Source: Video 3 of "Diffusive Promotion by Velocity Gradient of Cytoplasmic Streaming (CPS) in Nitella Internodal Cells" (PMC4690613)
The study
The authors microinject fluorescent nanoparticles into living giant internodal cells of the green alga Nitella flexilis (cylindrical, more than 100 µm in diameter and several cm long) and film them to measure the flow separately in the central vacuole and in the thin cytosol layer (about 10 µm or less) near the cell wall.

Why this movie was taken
It belongs to the cytosol measurements. Green is the fluorescence of 500 nm dye-filled tracer particles, which carry no motor proteins and so cannot move by themselves. They were injected into the cytosol with a glass needle on a micromanipulator. No genetic modification or drug is mentioned. Single panel. The paper does not say what the dim red colour or the large bright round spot is. The microscope and objective used for this particular movie, the frame interval, duration and scale are not stated; no clock or scale bar is visible in the frames supplied. Many frames in the file are repeats.

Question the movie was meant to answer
What happens to tracer particles over time after they are injected into the cytosol, and where do they go?

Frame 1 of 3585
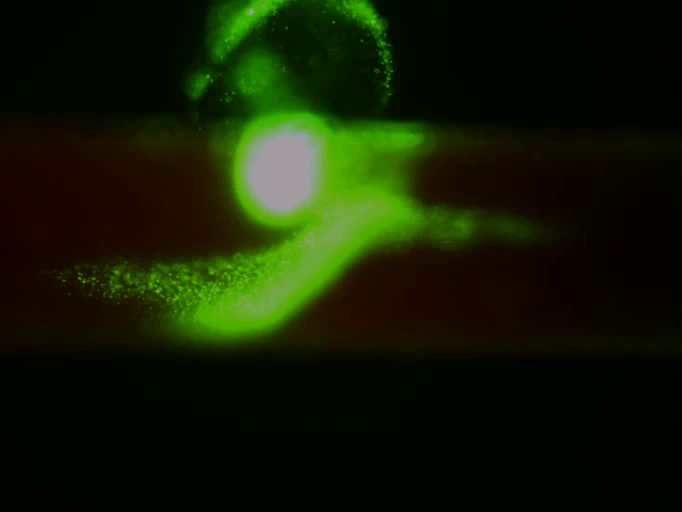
The system is a single giant Nitella cell, a walled cylinder whose central vacuole presses the cytoplasm into a thin layer. In characean cells generally, chloroplasts sit fixed in the outer cortex, with polarized actin bundles along their inner face. Myosin XI hauls endoplasmic reticulum and other organelles along this actin, and they drag the surrounding cytosol with them. Opposite actin polarity on the two sides of the cell gives two opposing streams, which mix and distribute material over centimetres that diffusion could not cover. The tracers have no motors, so the experiment asks whether and where the moving cytosol carries them.

The cell already holds a heavy load of tracers, and its dim red body is probably chlorophyll autofluorescence. A dense oblique mass frays lengthwise into individual particles on one side and a fainter, blurred tail on the other. Diffusion would hardly spread 500 nm particles over more than a cell diameter quickly, so streaming probably drew out these tails, although injection pressure could have too; one frame cannot show motion. The saturated round body may be a concentrated tracer pool near the puncture, but its identity is unknown. Particles rimming a rounded outline beyond the wall suggest that some leaked out or were never delivered.

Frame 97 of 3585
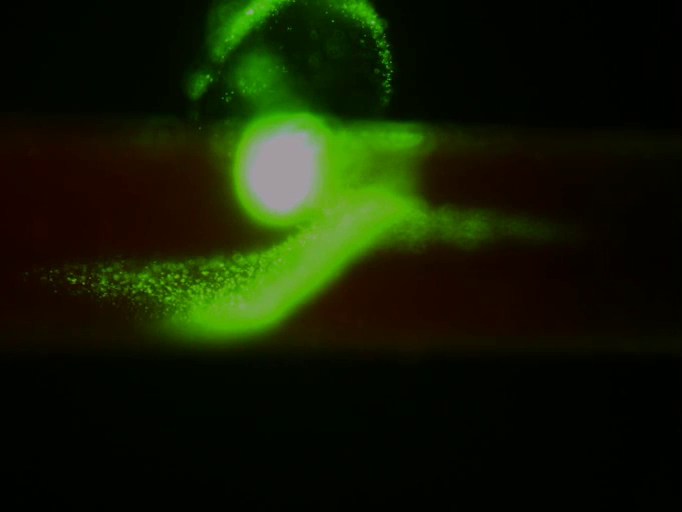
The cytosol is carrying tracers away from the injected mass in two opposite directions at once. The particle-rich tail shifts by about a twentieth of the cell's width and the fainter tail on the other side by about as much, both gradually and nearly along the cell axis. Recognisable groups of tracers shift together, so they are travelling rather than just brightening in place. Because the particles have no motors, surrounding fluid must be moving them, most simply the two opposing myosin-driven streams.

Injection pressure now looks less likely: neither the mass nor the saturated round body swells. The mass stays largely in place while its two ends creep apart more slowly than the tails, as if sheared across the boundary between streams. Its core may sit in slow fluid there or be clumped. The blurred tail probably lies at another depth, yet it keeps much the same pace as the sharper one. Particles outside the wall stay put, as expected where no cytosol flows.

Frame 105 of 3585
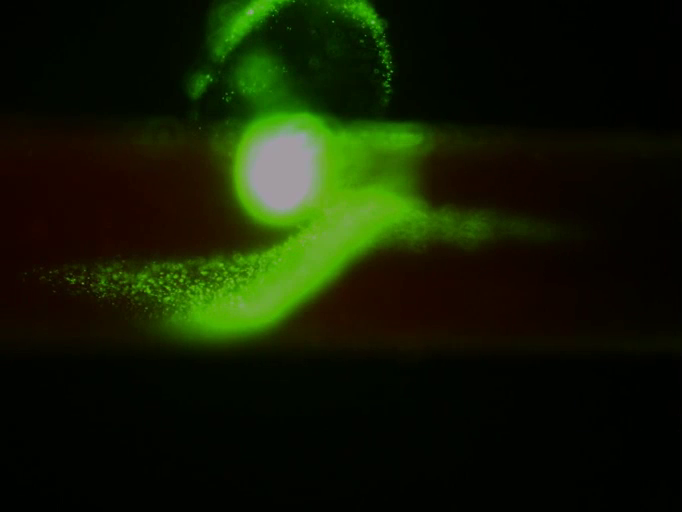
The two streams keep moving, but over so few frames each carries its tracers by less than a hundredth of a cell width. The particle-rich tail and the fainter tail creep in opposite directions by about equal amounts while particles outside the wall stay still, so the creep belongs to the cytosol and isn't image drift. It is about what the earlier pace predicts, and neither stream has stopped.

Recognisable tracers along the inner edge of the particle-rich tail keep nearly the same positions relative to each other and to the dense mass. That shows no sudden burst at this moment, but the interval is too short to separate slow flow throughout from faster flow in part of the tail. The saturated body also stays put.

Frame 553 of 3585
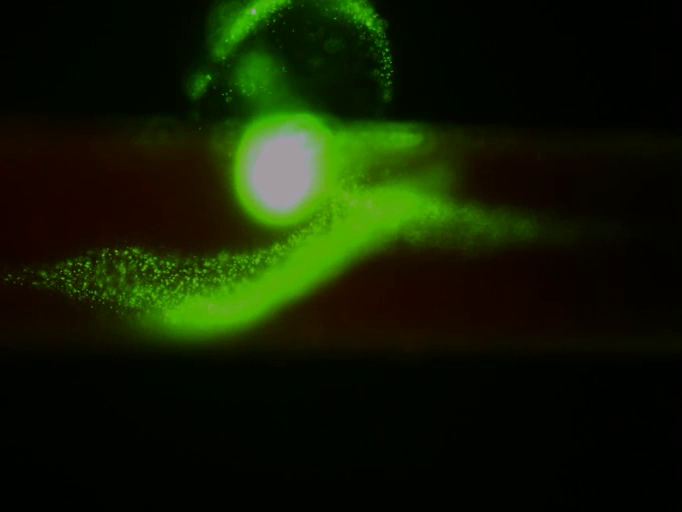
The cytosol is now shearing the dense tracer mass itself, not just drawing particles from its ends. The lower end shifts along the cell with the particle-rich tail by about a seventh of a cell width, while the upper end, by the saturated body, shifts the opposite way by about an eighth. The mass tilts closer to the cell axis, so its core is slow rather than anchored. This steady deformation fits two opposing streams on either side of a slow boundary.

Beside the saturated body, tracers become individually visible as the mass thins. The particle-rich tail reaches the edge of view and broadens behind its tip, because its middle runs ahead by about a quarter of a cell width while its midline-facing edge and the dense arm lag. Opposite, the blurred patch also advances by about a quarter of a cell width.

The pace per frame is the same as at first, so the streams are neither recovering nor failing over this stretch. In this study's companion movies, inserting or withdrawing a needle stops streaming; whether the streams here are still slowed by their own puncture is a guess.

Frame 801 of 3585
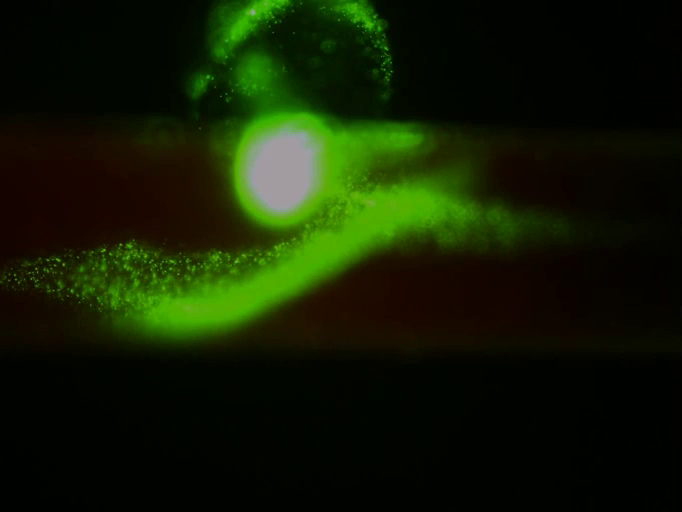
The opposing cytosolic streams continue to pull the tracer deposit apart, and the dense mass now stretches as well as tilts. Its two ends separate by a further sixth or so of the cell's width, roughly equally in each direction, while its middle stays near the same place and narrows. That pattern suggests velocity passes through zero within the mass and rises on either side, as expected across the neutral line between two myosin-driven streams.

The lower stream carries a broader swarm of individual tracers out of view, and the blurred tail opposite advances by about an eighth of a cell width. Both move gradually, without a stop or burst. Beside the saturated body the particle band grows sparser, probably because tracers leave downstream faster than they are replaced.

The saturated body and a bright patch near the wall beside it neither shift nor deform. Their tracers are therefore probably outside the moving cytosol, perhaps in a wound plug or on the cell's exterior.

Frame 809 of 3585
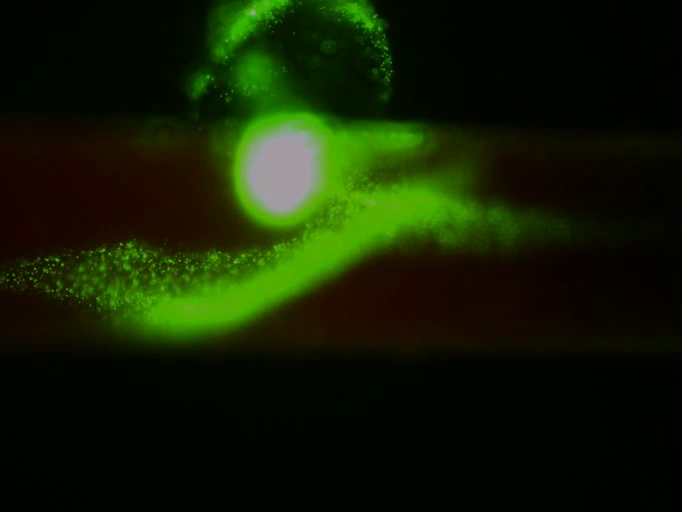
The cell shows almost no visible transport over these few frames. Both ends of the dense mass, the swarm in the lower stream and the blurred tail opposite keep their outlines, and the two arms creep apart by only about half a hundredth of a cell width each. That is what the slow, steady shearing of the preceding interval predicts, so streaming has not stopped.

Tracers beside the saturated body, and those along the upper edge of the lower stream's swarm, keep the same arrangement relative to their neighbours. So little real time may pass here that this tests neither their Brownian motion nor whether some tracers travel faster than others. The interval is also too short to test whether the saturated body is really outside the moving cytosol.

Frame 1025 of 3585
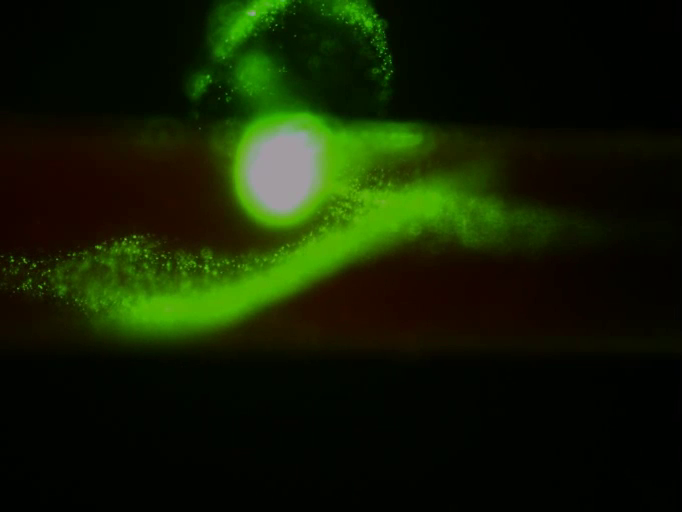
The two opposing streams go on pulling the deposit apart, and the lower stream now shows shear across its own width. A landmark inside the lower arm of the dense mass moves steadily along the cell by about a tenth of a cell width, and swarm tracers beside it keep pace. The sharply visible tracers on the swarm's midline-facing edge shift by only about a thirtieth, the outermost of them backward, and creep toward the midline. The blurred tail opposite advances by about an eighth.

This edge lies near the cell's midline and about level with the mass's nearly stationary middle, so both probably mark the neutral line, where opposing drag cancels. Neighbouring cytosol clearly overtakes the edge tracers. Alternatively, they may be stuck or at another depth, since they are in sharper focus than the mass.

The saturated body remains unmoved, so it still shows no sign of feeding the streams.

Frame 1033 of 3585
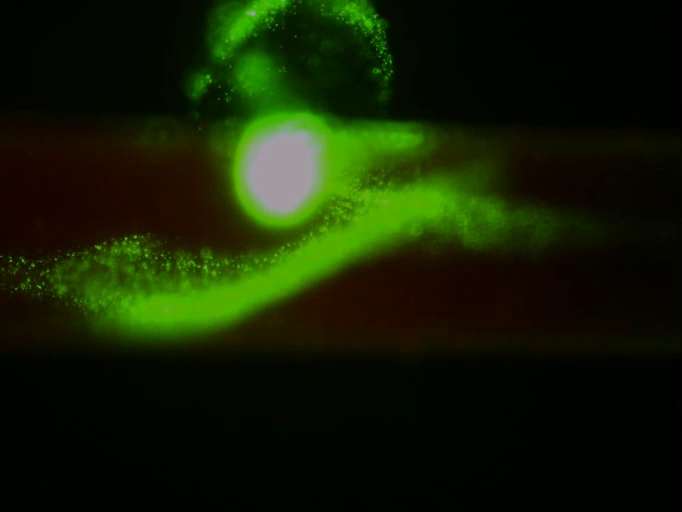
The two streams keep creeping past each other, but over these few frames by less than a hundredth of a cell width each. The lower arm and the opposite arm shift in opposite directions while particles outside the wall stay still, so slow streaming continues at about the recent pace, with no burst or reversal.

The individual tracers between the saturated body and the mass keep their arrangement, as do those along the swarm's midline-facing edge. This can't show whether the edge tracers are stuck or lie in near-stationary cytosol at the neutral line, because even tracers in the moving arms barely shift over so short an interval.

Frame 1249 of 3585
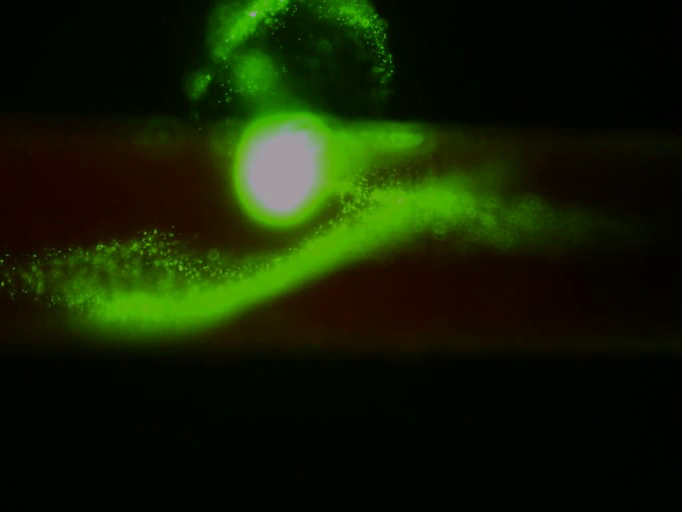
The cytosol is now visibly flowing in opposite directions within the swarm beside the lower arm. The sharply visible tracers on its midline-facing edge move back past the swarm, following the opposing stream and drifting toward the midline. The outermost travel a little under a tenth of a cell width, while the lower arm's core moves about a tenth the other way. An out-of-focus tracer between them drifts with the edge but covers less than half that distance.

These edge tracers are therefore not stuck. The level where velocity passes through zero has moved from the swarm's edge slightly into the swarm, and swarm tracers beyond it still follow the lower stream, but more slowly than before. The edge tracers may therefore be moving because the neutral line has shifted past them, as well as because they drifted toward the midline. The graded speed fits fluid sheared between two streams, although depth differences may contribute.

The blurred tail opposite advances by about an eighth of a cell width, and the saturated body stays unmoved.

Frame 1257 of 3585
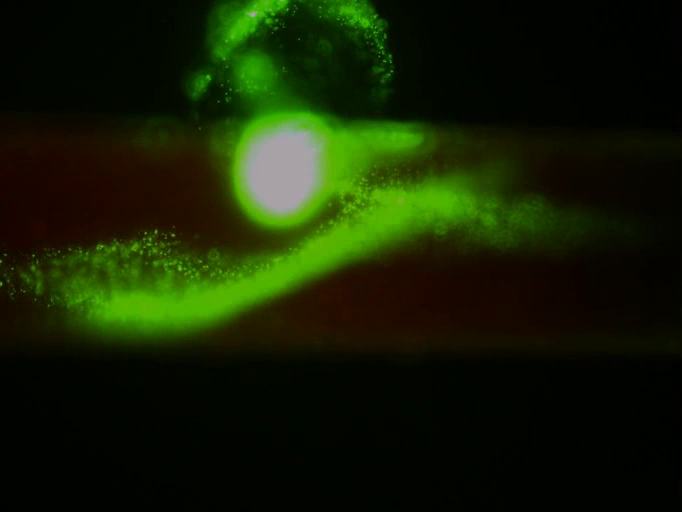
The two streams keep creeping, though over these few frames the lower arm and the opposite arm each shift by less than half a hundredth of a cell width, in opposite directions. The edge tracers, the out-of-focus tracer near them and the lower arm beside them keep the same spacing by eye. The opposing flows within the swarm could therefore continue unseen, and this interval neither supports nor weakens them. It does show that the edge tracers are not being swept back in a fast surge at this moment.

Why those tracers began to move remains open. They may have drifted out of slow cytosol, or stayed in place while the neutral line shifted past them, perhaps as local streaming changed after the puncture. A longer interval is needed to separate these possibilities.

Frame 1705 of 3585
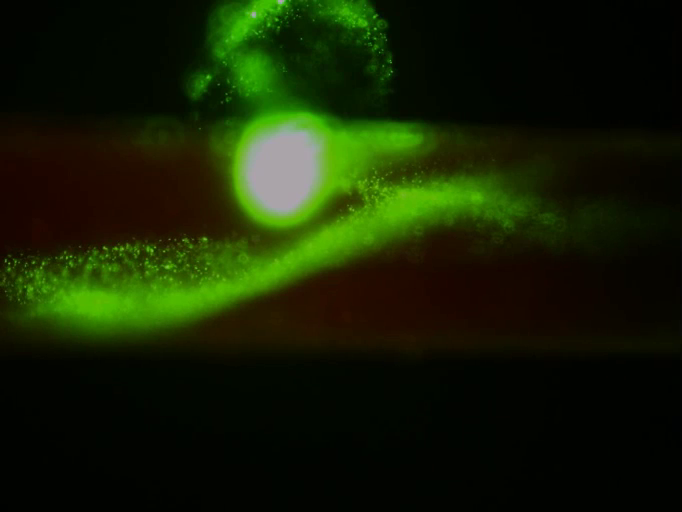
The two opposing streams keep sliding past each other within the swarm. The sharp tracers on its midline-facing edge are carried back along the cell by about a fifth of its width, while the lower arm's leading core travels about as far the other way. The out-of-focus tracer between them follows the edge tracers but covers only a little over half their distance, as fluid sheared across a neutral line should. The sharp edge tracers and blurred arm may still lie at different depths.

Inside the swarm, tracers that were running with the lower stream slow to about half their pace, and those nearest the edge come almost to rest. The neutral line has therefore moved further into the swarm, toward the lower wall, while the arms on either side keep most of their pace. A general recovery from the puncture would be expected to speed both streams, so a local rearrangement of flow fits better; its cause is unknown, and a change in the depth of the visible tracers could mimic it.

Shear is also thinning the deposit. The lower core starts to separate from the arm behind it, the middle narrows, and the opposite tail dims as its tracers advance, probably through dilution. The saturated body remains unmoved.

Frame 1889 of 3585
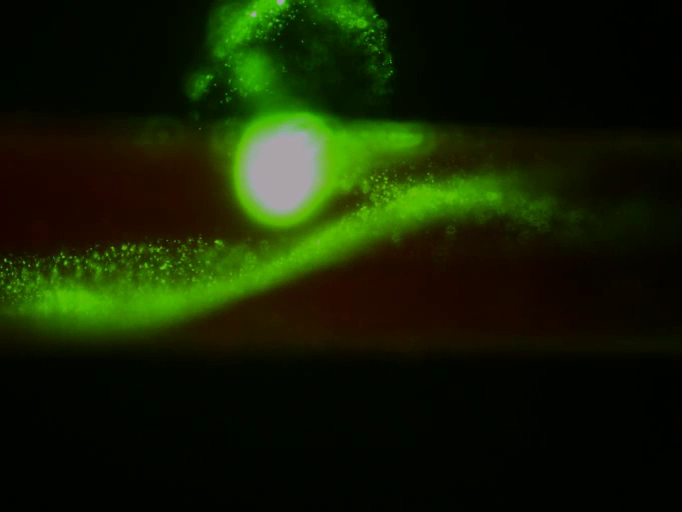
The two opposing streams keep shearing the swarm, with no stop or reversal. The sharp edge tracers travel together by about a fifteenth of the cell's width, almost parallel to the axis. The lower arm's core moves the other way by nearly a tenth, and its leading haze now reaches the edge of view. The out-of-focus tracer between them again follows the edge tracers at roughly half their distance. This repeats the earlier speed ordering, so the neutral line probably still lies between that tracer and the arm's core.

The opposite arm's leading tracers advance by a little under a tenth, while the mass's middle hardly moves and the saturated body stays put. The lower core also looks patchier and less solid, probably because shear is spreading its packed tracers. At nearly the same pace per frame as before, transport looks like passive carriage by a sustained flow, although repeated frames prevent a true speed.

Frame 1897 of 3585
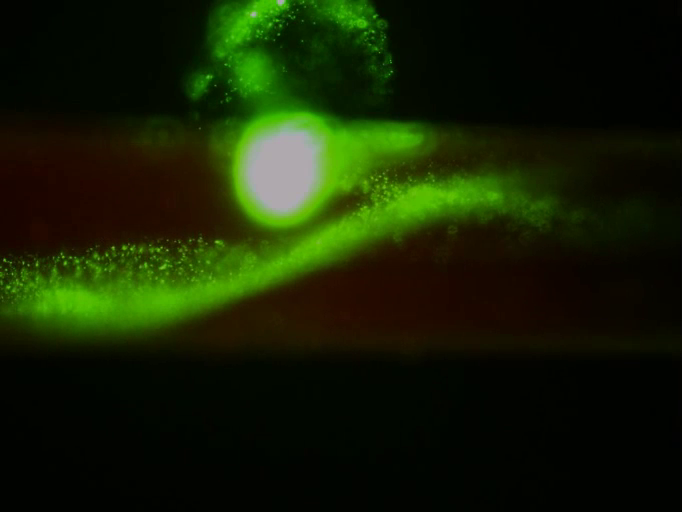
The two streams keep creeping, but over these few frames each arm shifts by only about half a hundredth of a cell width. The sharp edge tracers, the out-of-focus tracer beside them and the lower arm's core keep their spacing by eye, and neither stream stops or surges. The interval is too short to test the speed of the streams or the position of the neutral line between them.

The individual tracers between the saturated body and the mass also keep their arrangement, with no sign of a surge drawing tracers out of that body. Its outline and the patch beside it along the wall stay fixed. Whether it slowly sheds tracers can't be judged over so brief an interval.

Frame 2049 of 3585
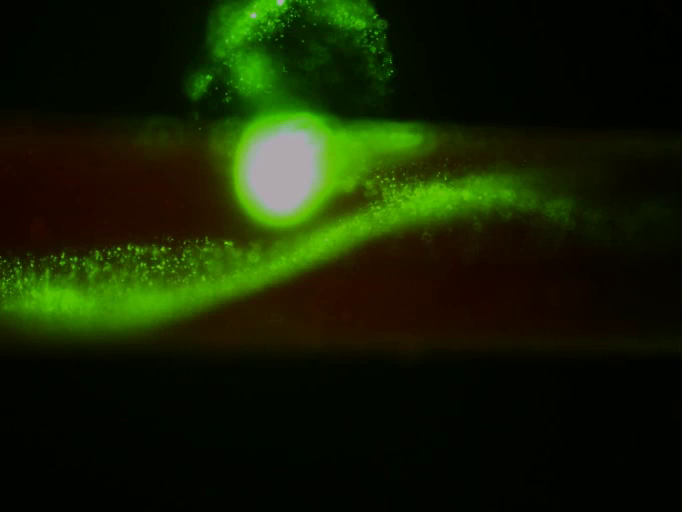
The two streams continue to shear the deposit steadily, with no stop, burst or reversal. The sharp edge tracers drift back together by about a twenty-fifth of the cell's width, while the lower arm's core travels nearly twice as far the other way. The opposite arm's leading tracers advance by about a fifteenth. The edge tracers' lag behind both arms is expected if they lie nearer the neutral line, but their slightly slower pace than before is too small a change to interpret.

Defocused tracers on the opposite arm's midline-facing flank advance further than the arm itself, by about a tenth. Tracers nearest the saturated body lag well behind both. The opposite stream is therefore slowest beside that body and fastest toward the midline. This could be drag from an obstruction, a difference in depth, or both.

The body and its wall patch stay fixed. Individual tracers are still visible at the edge of the patch's glare and move off with the opposite stream, so the body may be shedding a few, or slow tracers once hidden there are coming into view.

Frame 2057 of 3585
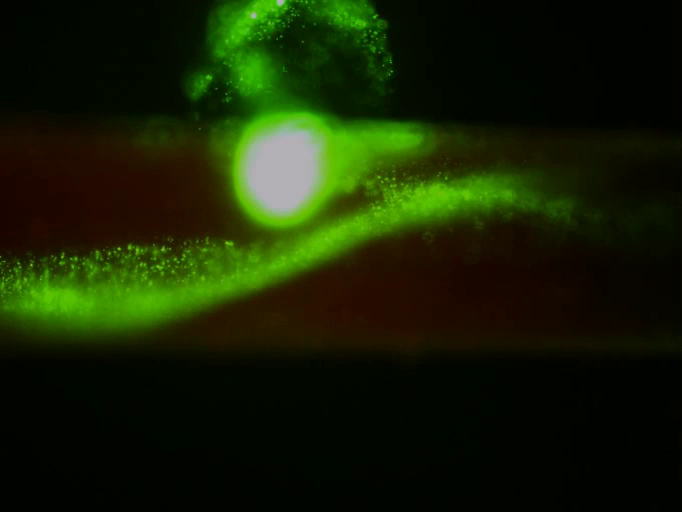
The streams creep only about half a hundredth of a cell width in these few frames, the lower arm one way and the opposite arm the other. The sharp edge tracers and the individual tracers between the saturated body and the mass keep their positions by eye. That is close to the recent pace, so neither stream has stopped, but the interval tests neither their speed nor the neutral line.

The lower core and the haze around the opposite arm look slightly smoother, although no tracers have visibly moved. Tracers pulled apart by shear would not repack in place, so this is probably a change in image quality and says nothing about mixing. The displacements of the arms and edge tracers remain the firmer evidence for shear.

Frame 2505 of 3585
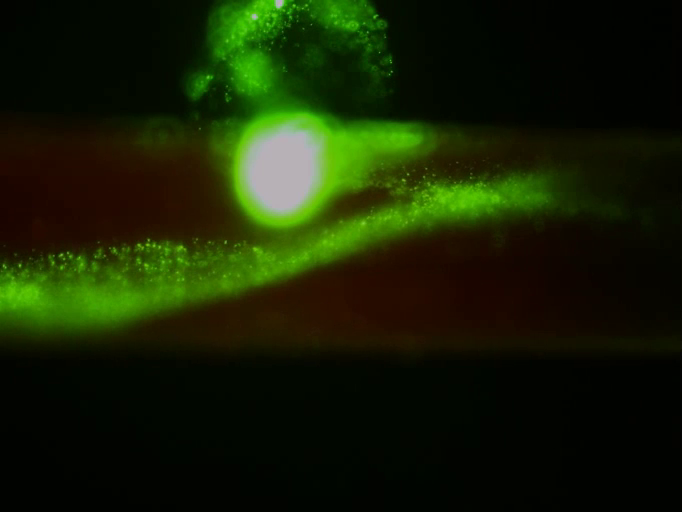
The two opposing streams go on stretching the deposit, and its thinning is clear from geometry. The lower arm's core travels about a sixth of the cell's width along the axis, and the opposite arm's leading tracers move about as far the other way. The neck keeps its place as an outline, but tracers inside it move into the opposite arm by about an eighth, so the neutral line lies toward its lower side.

The sharp edge tracers are carried back by about a tenth. Swarm tracers further from the edge, which once ran with the lower stream, now almost stop, and the lower arm slows too. The neutral line has thus moved deeper into the swarm, by roughly a tenth of a cell width since the early frames. A very faint, strongly defocused patch meanwhile crosses the tracer-poor cytosol on the lower side at several times the lower arm's pace. The slowing is therefore probably local or limited to certain depths.

Beside the saturated body, tracers have moved downstream and a nearly tracer-free gap has widened behind them. A sparse file of tracers above the gap still reaches back to the body's wall patch, so the body may shed a few or release none.

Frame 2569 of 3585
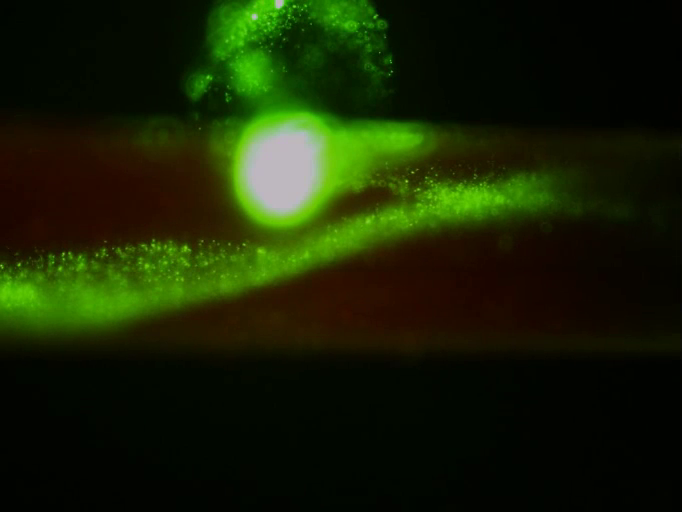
The opposing streams continue without stalling or surging. The lower core moves by about a forty-fifth of the cell's width, while the opposite arm and the swarm's sharp edge tracers move the other way by about a fiftieth. Two faint, out-of-focus tracers flanking the opposite arm, on the side away from the saturated body, are carried downstream by roughly a thirtieth. They outrun the dense arm, so this stream is faster on its midline-facing flank than nearer the body, unless they simply lie at a faster depth. They also show that surrounding cytosol moves, not only the places where tracers are packed.

The neck between the arms holds its outline. The nearly tracer-free gap beside the saturated body doesn't measurably widen, nor does it refill. The body and its wall patch stay fixed.

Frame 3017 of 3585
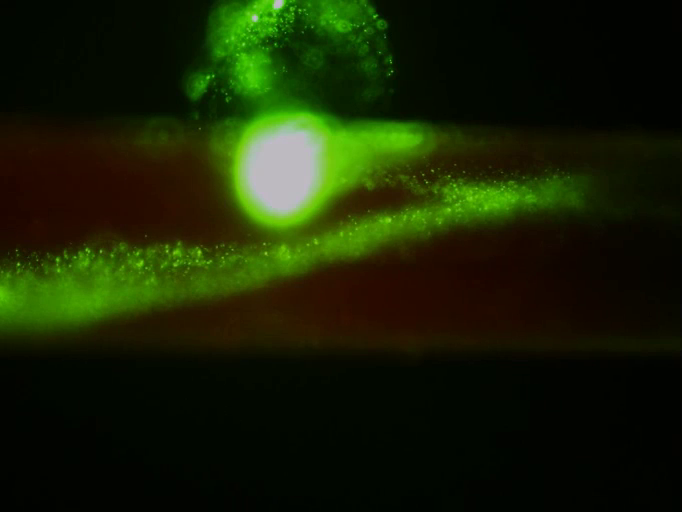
The two opposing streams keep drawing the deposit apart, and the sharp edge tracers show where they are going. They drift back by a little under a tenth of the cell's width. A bright tracer at their leading end travels nearly as far beneath the saturated body, into the upper edge of the neck. These tracers therefore appear to share the opposite arm's stream; that arm advances by roughly an eighth. The lower arm moves a similar distance the other way, its brightest core leaving view. Tracers also keep passing through the neck, so the neutral line lies nearer its lower side.

Within the swarm, tracers that had almost stopped begin to follow the lower stream again, and the lower arm speeds up. The neutral line is thus moving back toward the midline, so its earlier shift was reversible.

A faint, defocused particle also appears at the swarm's edge and travels with the lower stream, against its sharp neighbours. Opposing motions therefore overlap at different depths, perhaps in deeper cytosol or the vacuole, whose fluid is dragged along by the cytosol in characean cells (PMC4590424). Sideways shear may not explain every speed difference. The saturated body remains fixed, and the cleared gap stays largely unfilled.

